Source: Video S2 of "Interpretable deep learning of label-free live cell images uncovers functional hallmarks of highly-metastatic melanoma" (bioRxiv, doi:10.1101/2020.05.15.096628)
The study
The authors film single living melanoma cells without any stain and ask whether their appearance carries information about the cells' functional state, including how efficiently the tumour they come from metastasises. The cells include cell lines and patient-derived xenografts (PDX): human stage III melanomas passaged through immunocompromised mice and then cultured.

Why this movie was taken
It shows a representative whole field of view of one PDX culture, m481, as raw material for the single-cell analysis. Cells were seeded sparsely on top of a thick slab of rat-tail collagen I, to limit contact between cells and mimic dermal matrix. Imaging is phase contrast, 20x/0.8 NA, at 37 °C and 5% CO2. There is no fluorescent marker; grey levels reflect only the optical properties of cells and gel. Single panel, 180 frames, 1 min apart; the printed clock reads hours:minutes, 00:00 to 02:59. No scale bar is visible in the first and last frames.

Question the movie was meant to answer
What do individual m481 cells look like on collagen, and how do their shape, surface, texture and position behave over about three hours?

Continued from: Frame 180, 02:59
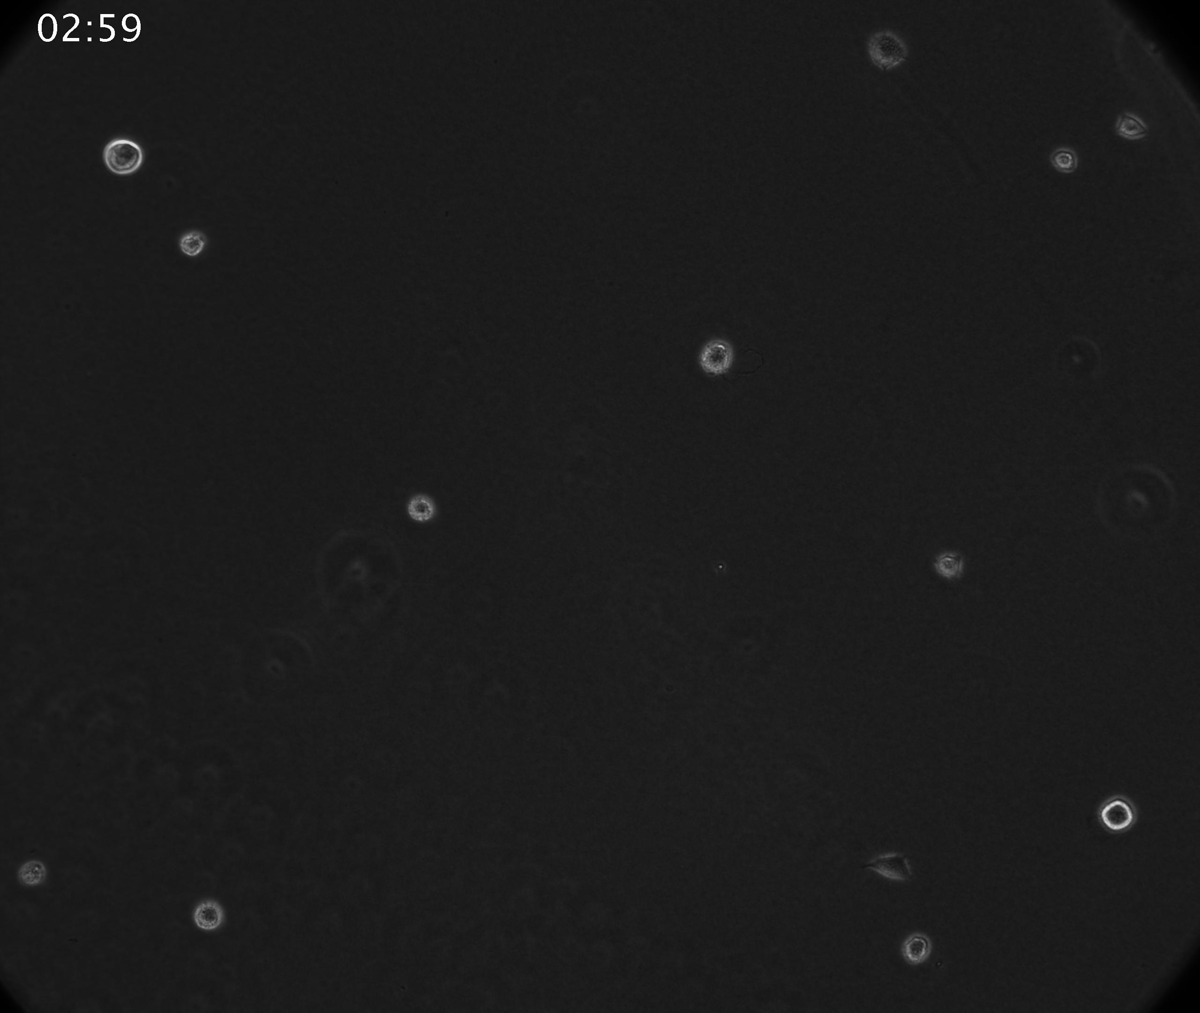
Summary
These melanoma cells sit on soft collagen, where integrin grip favours spreading while actomyosin tension favours rounding and, when membrane detaches from cortex, blebbing. Rounding dominates at 00:00. The granular central cell blebs from the first frames: dark-centred blebs appear in nearly every minute from 00:06 to 00:40, pause briefly at 00:41 to 00:44, return at 00:45 and cluster again at 00:55 to 01:00. Blebbing is sparser from 01:03 to about 02:04, then resumes with some larger blebs until the end. Pressure and cortical repair probably drive this cycle. The oval at 02:06 is probably one broad bleb. The cell ends about half a diameter from its start, stepping at 01:18 to 01:25 and creeping from 02:06.

Slower changes show a minority of cells gaining grip. The cell near the large bright-rimmed cell, compact and bright at 00:00, loses its bright core by 01:21, becomes a lens by 01:56 and a wedge with a thin tail from 02:18 to 02:59, with a release and regrowth of the tail at 02:35 to 02:42. The uppermost cell gains roughly a quarter in area and loses more than half its contrast, mostly after 01:10. The outer paired cell flattens from about 01:56 and stretches after 02:29, and the small cell between the central and large cells dims late. So the early statement that no cell spreads stops holding after about 01:10. The inner paired cell creeps about three quarters of a diameter toward its partner between 00:45 and 02:06, by crawling or rolling, and then stops.

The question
The movie answers this partly. Most m481 cells remain single, rounded and nearly in place, but differ in size, rim and granularity (00:00, 02:59). Surface bulges form and retract within minutes (00:38 to 00:41, 00:44 to 00:47), mild ovals and corners often relax over minutes to tens of minutes, and flattening takes tens of minutes to hours and largely lasts (dull cell 01:10 to 02:59). Net displacements stay below one diameter. Texture is harder to interpret, because thickness, focus and composition all alter phase contrast, but the flattening cells dim while other cells keep their contrast, so this is not a change of the whole image. Adhesion, cell height and viability are unseen. One field cannot establish what is typical of m481 or link appearance to metastasis.

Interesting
First, about four of thirteen cells dim and broaden while neighbours stay round, and several first show corners or fine threads. This probably means asynchronous attachment and flattening. I am confident for the tapered cell, fairly confident for the uppermost and outer paired cells, and less so for the fourth. Paxillin and actin reporters, height imaging and collagen reflection would separate grip from tilt.

Second, the central cell blebs mostly on one flank and, when it does move, moves away from the faint loop on that side, so the blebs do not lead it. A persistently weak cortex is likely, but blebs at other sites and possible rolling leave the cause uncertain. Elsewhere, blocking blebs in melanoma cells stopped them resisting death after loss of attachment (PMC10753850), so blebbing need not mean this cell is dying. Faster imaging of membrane, ezrin and myosin, with myosin or ROCK inhibition and a caspase reporter, would test pressure-driven blebbing against apoptosis.

Third, the faint loop beside this cell stays fixed for three hours, and more of its line emerges as the cell moves off. It is therefore not a bleb. It could be a feature of the gel surface or a footprint of membrane or matrix left by the cell; I cannot tell which. A membrane dye, collagen reflection and z-stacks would show its origin.

